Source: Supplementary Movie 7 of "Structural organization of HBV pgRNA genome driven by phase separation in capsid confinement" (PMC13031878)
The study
The authors combine computer simulations with test-tube experiments to ask how the viral pregenomic RNA is arranged inside the capsid, and what part is played by the arginine-rich, disordered C-terminal domain (CTD) of the capsid protein, which lines the capsid's inner surface.

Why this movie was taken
It belongs to the cell-free experiments that accompany the simulations. Synthetic CTD peptide and a 15-nucleotide poly-adenosine RNA (A15), about 10 µM each according to the text, are mixed in TE buffer (pH 7.5) at 150 mM salt. The mixture is put in a small well on a PEG-passivated glass coverslip; the methods give 30 min incubation before observation. There are no cells, capsids or full-length viral RNA. Imaging is bright field on an inverted microscope, single panel, with no fluorescent label, so grey levels reflect only optical contrast and focus. Frame interval, duration and scale are not stated.

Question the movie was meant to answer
What does the mixture of CTD peptide and RNA look like under the microscope, and what, if anything, changes over time?

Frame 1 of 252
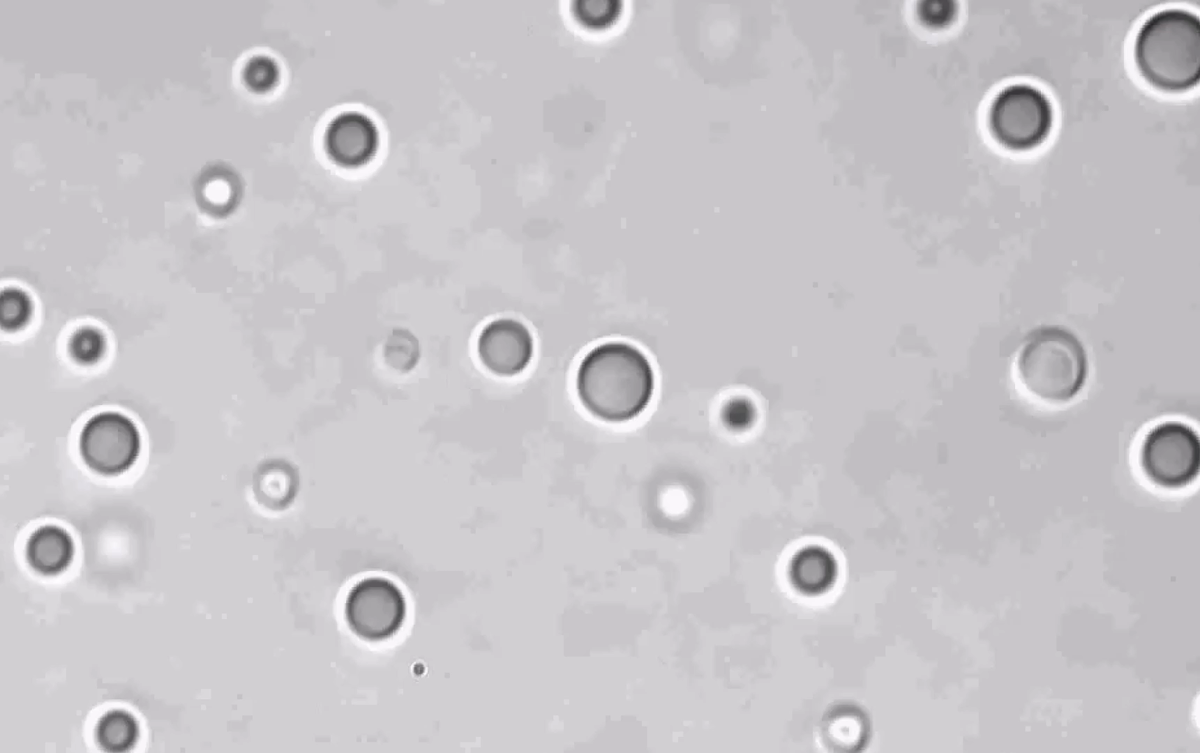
The CTD peptide and A15 RNA appear to have already separated from the buffer into dense droplets, so the movie opens on a demixed system. The HBV CTD is a disordered tail whose many arginines carry positive charge, and A15 is a short, flexible strand with a negative phosphate backbone. In other arginine-rich peptide and RNA mixtures, many weak, exchanging contacts between such chains, helped by release of counterions, drive complex coacervation: a phase rich in both polymers within a dilute one. Salt at 150 mM screens these attractions but evidently does not abolish assembly here. Poly-A offers no Watson-Crick pairing, so specific RNA folding is probably not required.

Isolated bodies of many sizes have smooth, circular outlines, as expected if surface tension rounds a liquid; solid aggregates would usually be irregular. Their contrast comes from refractive index, consistent with a denser interior, although no label proves that both partners are inside. Pale or bright-centred bodies probably lie at other heights, so they need not differ in composition.

Roundness alone does not prove fluidity. The test is whether droplets that touch merge and relax into one sphere, which would suggest that CTD-RNA contacts inside a capsid could also stay mobile.

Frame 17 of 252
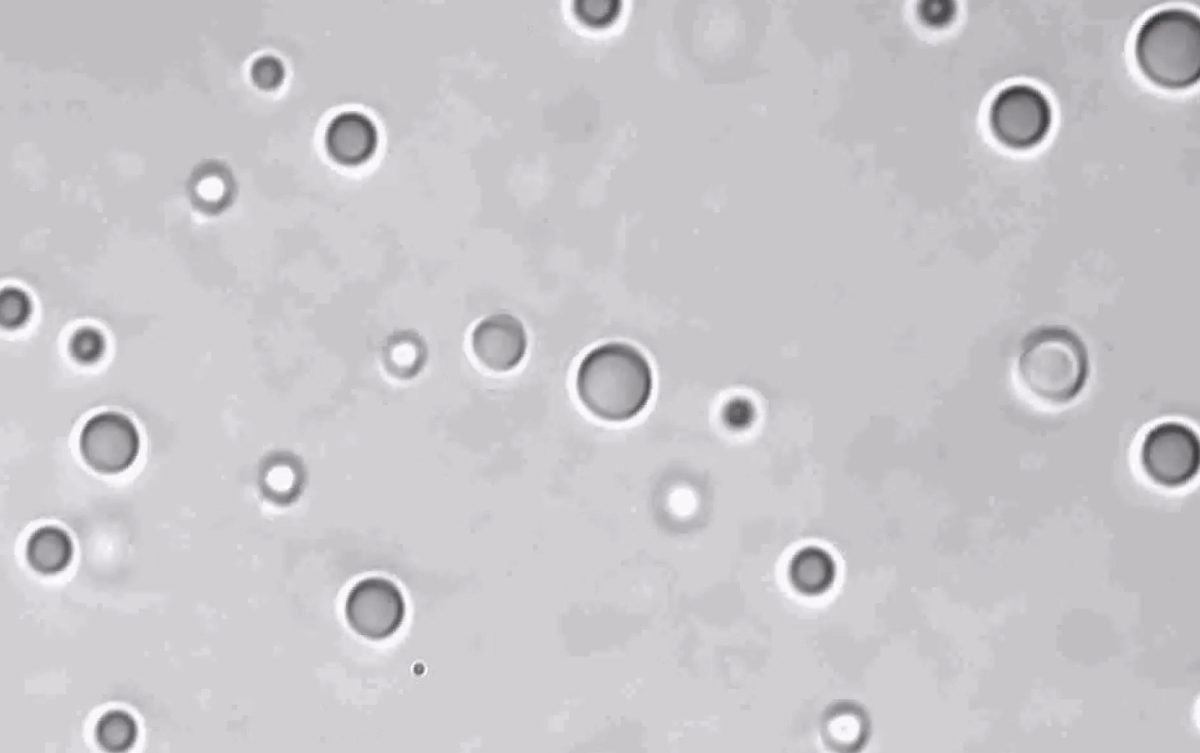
The droplets stay separate and keep their size, so this interval shows motion of the dense phase but neither fusion nor detectable growth. Most bodies, large and small, hold position, while a few move independently: the two leftmost of the central trio draw slightly together, and others shift in differing directions. Random thermal motion with some convection probably drives this better than one uniform flow. Size alone does not separate the groups, because a fairly large droplet moves while smaller ones stay put; the fixed ones probably rest on the PEG-coated glass and the movers remain suspended.

The trio's small left member turns from nearly invisible to bright-centred, and its larger neighbour loses much of its halo. The fixed droplets pale slightly at the same time, and every droplet that changes goes the same way, so the focal plane itself probably shifted. That still fits the view that contrast reports height relative to focus and not composition, but it does not show that these two droplets changed depth. With no contact yet, fluidity remains untested.

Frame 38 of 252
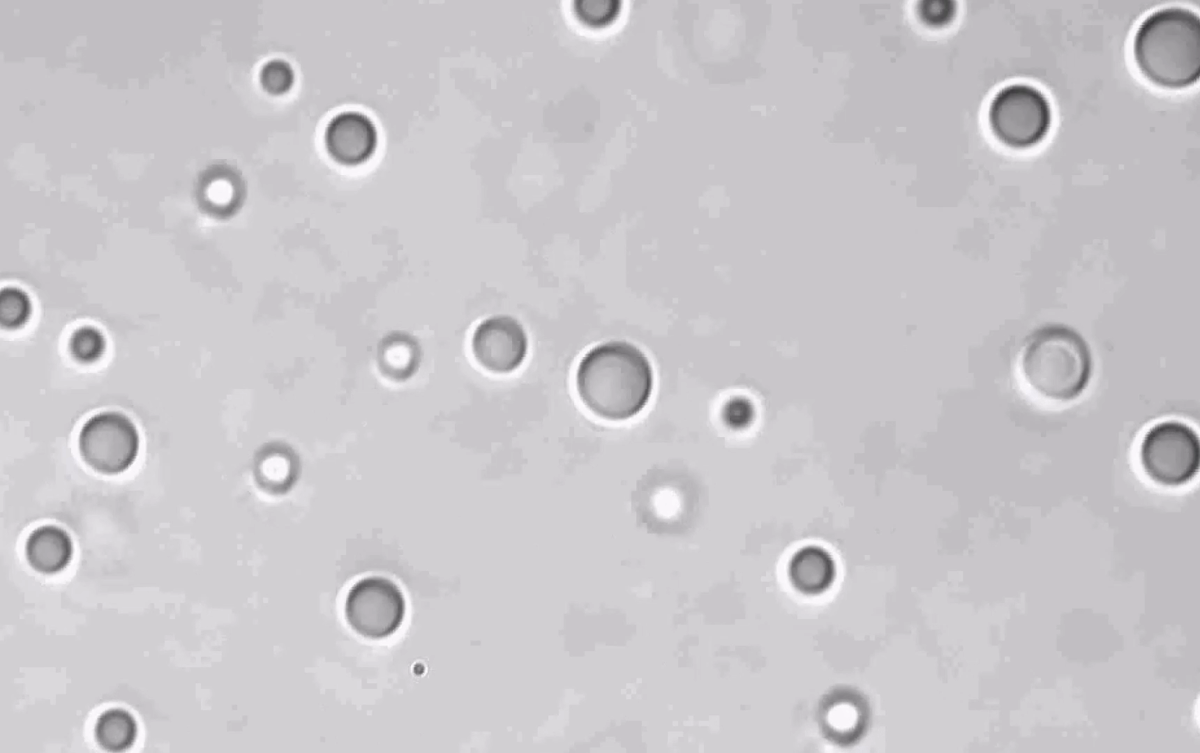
The dense CTD-RNA phase remains a set of separate droplets in slow motion: no pair touches, and neither large nor small ones measurably change size. Over this short interval, then, there is no detectable Ostwald ripening, in which small droplets would lose material to large ones.

The two leftmost droplets of the central trio now move slightly apart, reversing their earlier approach, so that approach was probably chance rather than attraction. Two neighbours at the upper left shift the same way, while several elsewhere take other directions; thermal jostling plus weak local flow would explain both.

Most sharply focused droplets stay put and most bright-centred ones move, which strengthens the idea that the focal plane lies near the glass and the movers are suspended at other heights. The small, dark upper-left droplet is an exception: it moves while nearly in focus, so it is probably close to the surface but not held by it. Fluidity is still untested.

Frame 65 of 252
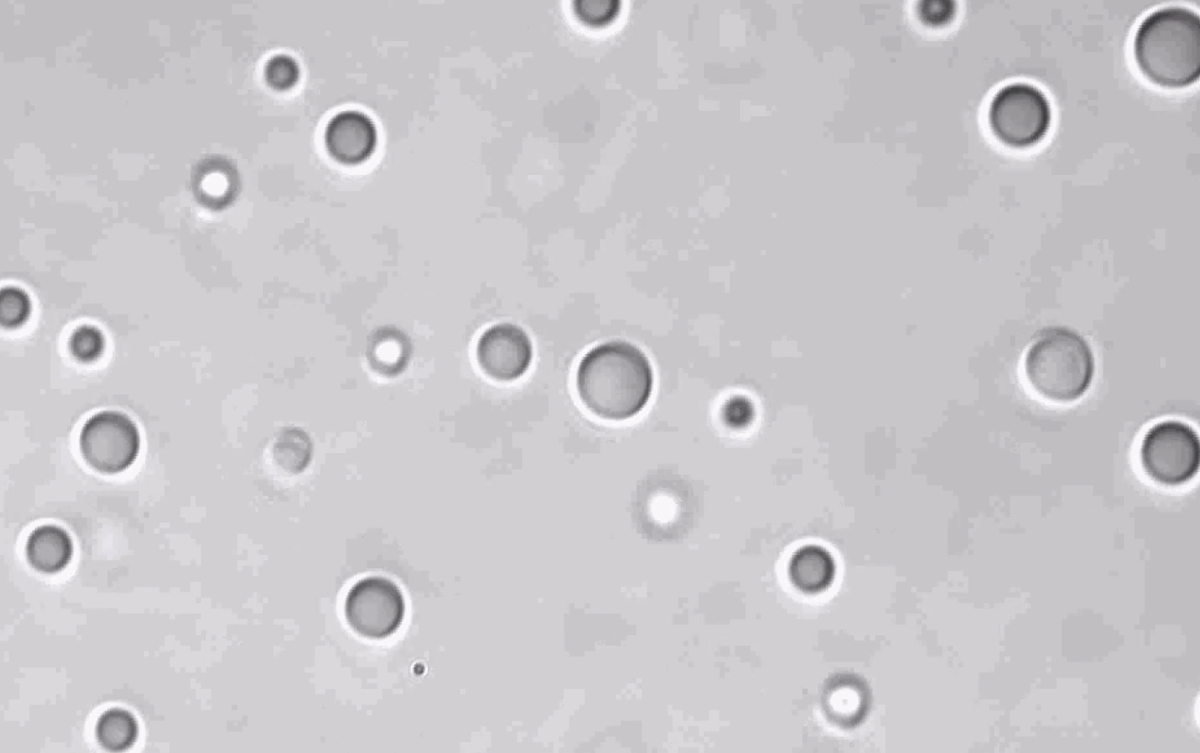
The suspended CTD-RNA droplets keep wandering, now clearly in depth as well as sideways, while the dense phase stays divided: no droplets touch, and none measurably grows or shrinks. The small droplet below and left of the trio loses its bright centre step by step and becomes a faint disc. Dissolution could also make a droplet fade, but its outline barely narrows, so it is more likely passing through focus, where a transparent droplet has least contrast. The trio's small left member dims and then brightens again, a reversal that fits vertical jostling better than loss of polymer.

Several movers shift up the field, but the trio's middle droplet and the pale one below it drift down, so weak flow cannot explain all the motion.

One correction: if contrast is lowest at focus, the dark, haloed fixed droplets probably sit slightly to one side of the focal plane and the bright-centred ones on the other. Fluidity remains untested.

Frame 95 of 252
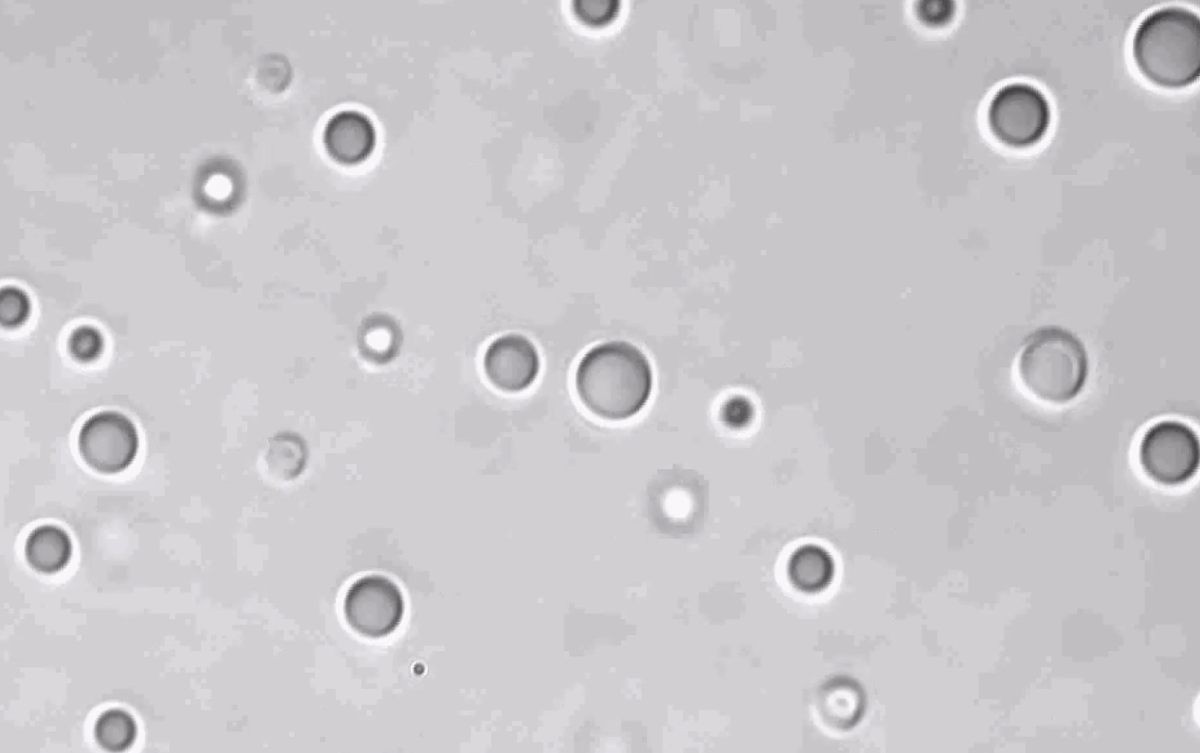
The suspended CTD-RNA droplets keep diffusing in three dimensions, and they do not all change depth the same way. The small dark droplet at the upper left, already known to move, fades to a faint disc without its outline narrowing. Most of that change comes late and quickly, as expected for a small body crossing focus and not for one slowly dissolving. This supports the earlier guess that it was near the glass but not held there. The large mover on the right also pales and gains an inner ring. By contrast, the trio's middle droplet darkens and gains a halo, approaching the look of the fixed droplets. The fixed droplets keep the same contrast, so the focal plane is steady, and settling or one-way drift alone cannot explain these opposite changes.

The middle droplet also closes about a fifth of its gap to the large, stationary member, while the small left member moves away. It is a candidate for a fusion test, but the two have not touched. Sizes remain steady, so fluidity and coarsening are still undemonstrated.

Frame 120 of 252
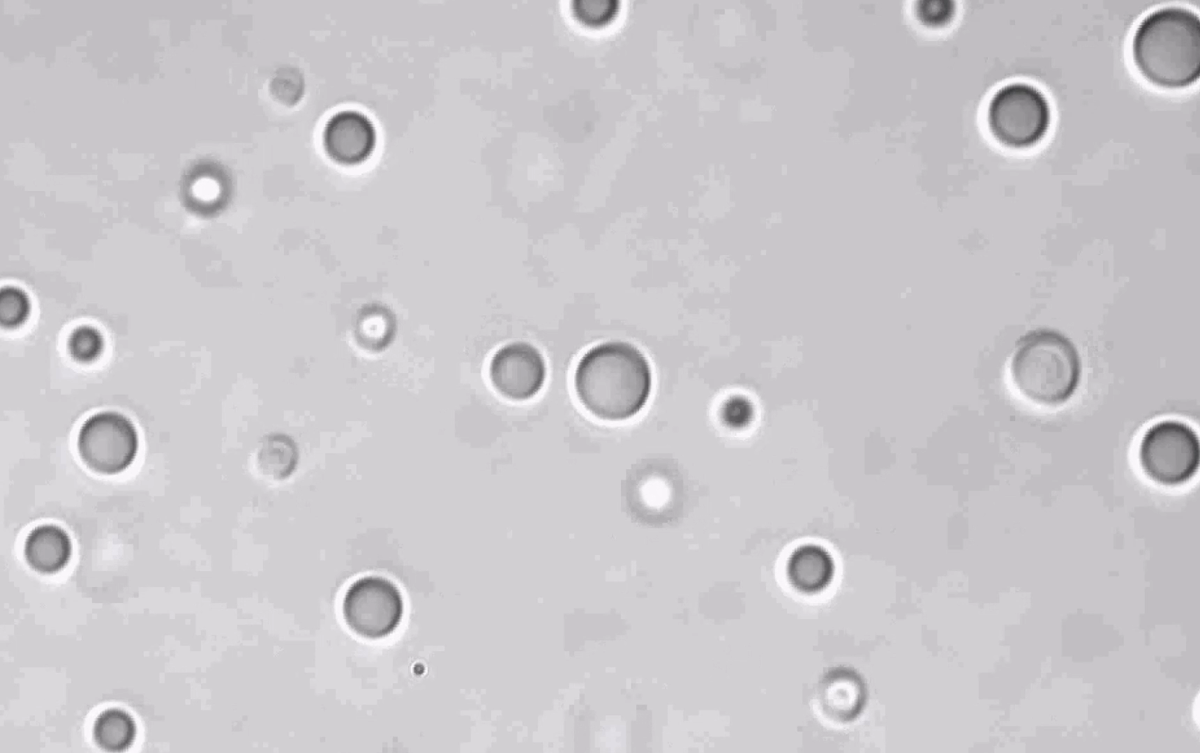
The CTD-RNA droplets are still diffusing as separate bodies, but two pairs are now closer to a fusion test. The trio's middle droplet holds its position at first, then from about a third of the way through moves steadily toward the large stationary member, closing roughly another fifth of the gap. On the way it pales and then partly regains its dark edge, so its earlier darkening was not steady travel in one direction but part of wandering in depth. The faint upper-left droplet also drifts toward its fixed neighbour.

Dark outlines stay separated in both pairs; the bright halos are optical and do not count as contact. Matching height is also needed, and the faint droplet's neighbour looks differently focused.

Several suspended droplets shift left, including the pale one below the trio, while these two approach rightward, so weak flow probably adds to thermal motion. Nothing here requires attraction. Sizes stay steady, leaving fluidity and coarsening undemonstrated.

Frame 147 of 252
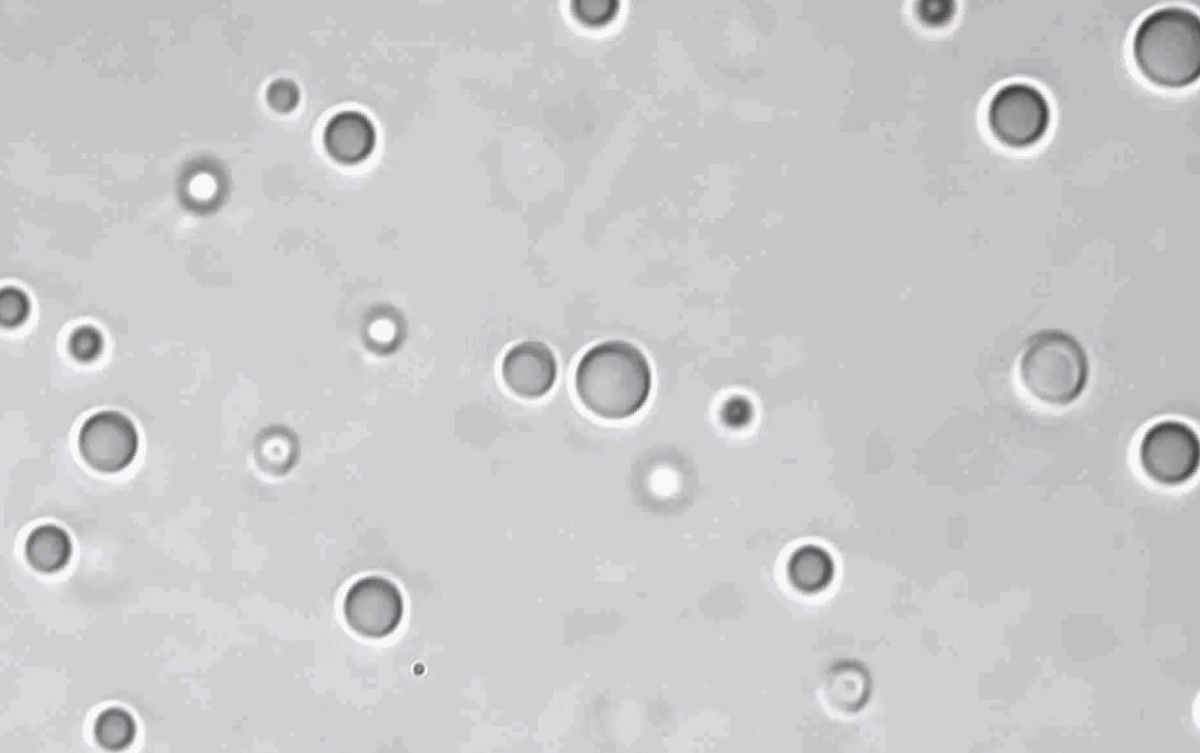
The suspended CTD-RNA droplets keep moving in depth, and two that had faded now recover, which is the best evidence so far that they were never dissolving. The small upper-left droplet regains its dark edge, mostly early in the interval, and the faint one below and left of the trio regains a bright centre. Their outlines keep about the same width, as expected when intact bodies pass back through focus.

The trio's middle droplet advances steadily and closes more than a third of its remaining gap to the large stationary member. The two now look similarly focused, so their heights are probably comparable, but their edges remain separate. The trio's left member, the pale droplet below and the large right-hand mover also shift rightward, so weak local flow carrying it toward a held droplet could explain most of the approach without attraction.

The upper-left pair makes little net approach. Droplet sizes stay steady, and fluidity still awaits a contact.

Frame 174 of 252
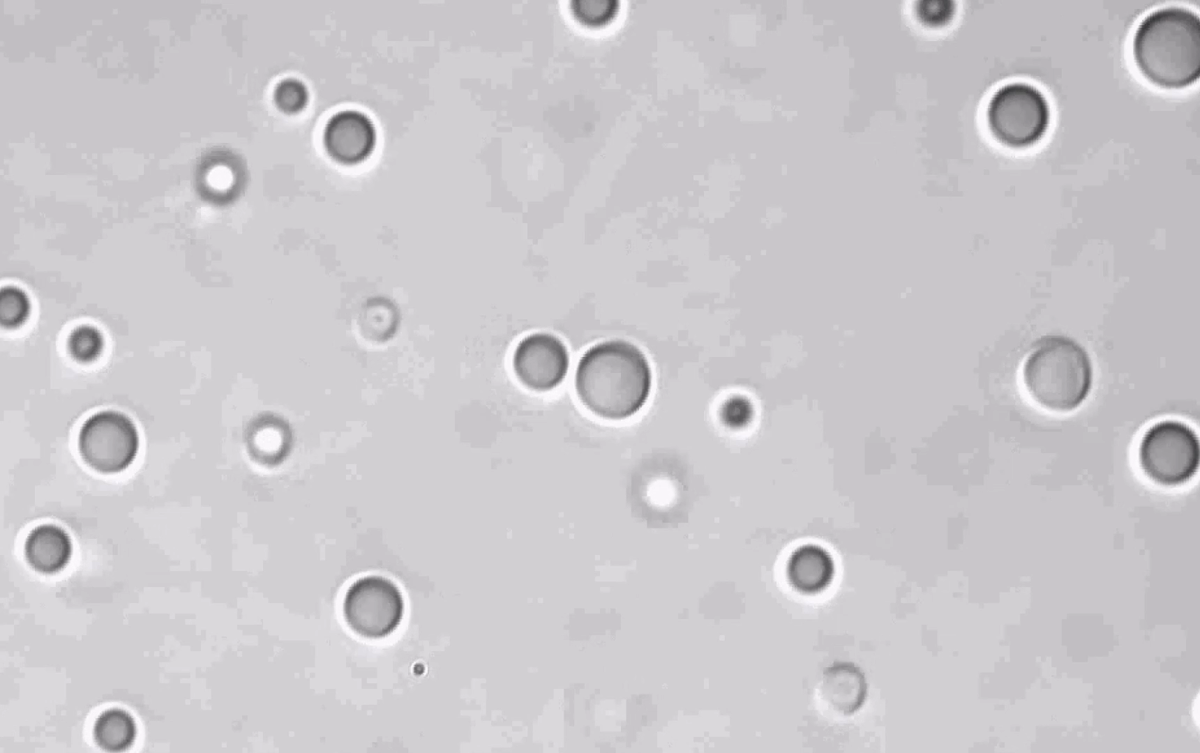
The middle droplet of the trio is now the strongest candidate for a fusion test: it moves fairly steadily toward the large stationary member and roughly halves the remaining gap. Its edge darkens to resemble that of its partner, so their heights are probably close, but the dark outlines remain separate and both bodies stay round, with no bridge or flattening. At 150 mM salt, electrostatic attraction is screened within about a nanometre, so charged CTD and RNA at the two surfaces could hardly pull across a visible gap. Yet the approach, which has continued in one direction for many frames, is straighter than the droplet's own random steps would give by chance, so something besides diffusion, perhaps a local current near the glass, probably helps.

A rightward flow shared by all suspended droplets is not the answer: the trio's left member and the pale droplet below now shift slightly left, although flow differing with height or place remains possible.

The small upper-left droplet also nears its fixed neighbour. Meanwhile, the trio's left member fades while the droplet below and left of it brightens, again fitting opposite changes in depth. Sizes stay steady; fluidity is still untested.

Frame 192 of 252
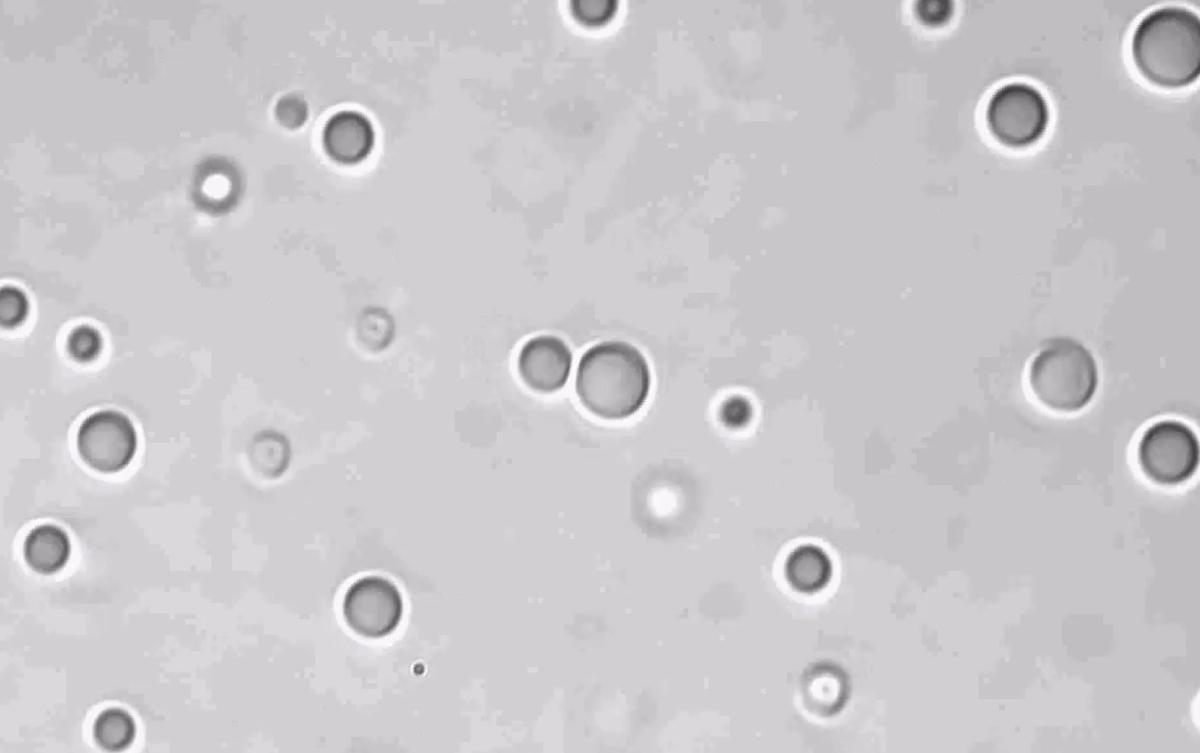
The trio's middle droplet reaches the large stationary member, but the two CTD-RNA bodies have not fused. It covers most of the small remaining gap at about its earlier pace, and then, in the last third of the interval, stalls once the two outlines meet in projection. A thin bright band still divides them, and although their facing edges look slightly straightened, overlapping halos can produce that without real deformation. Stalling is expected if buffer must drain from a narrowing film between two surfaces, but a pause in random motion would look the same. If they are already touching, fusion is delayed; if they lie at different heights, fluidity remains untested.

Most suspended droplets shift down the field while the fixed ones stay put, so weak flow probably adds to diffusion here. The middle droplet moves down much less, perhaps slowed by the nearby glass or its neighbour. The small upper-left droplet is carried closer to its fixed neighbour and fades late, and the one below and left of the trio loses its bright centre again. Their outlines keep their width, as expected for changing depth without loss of polymer.

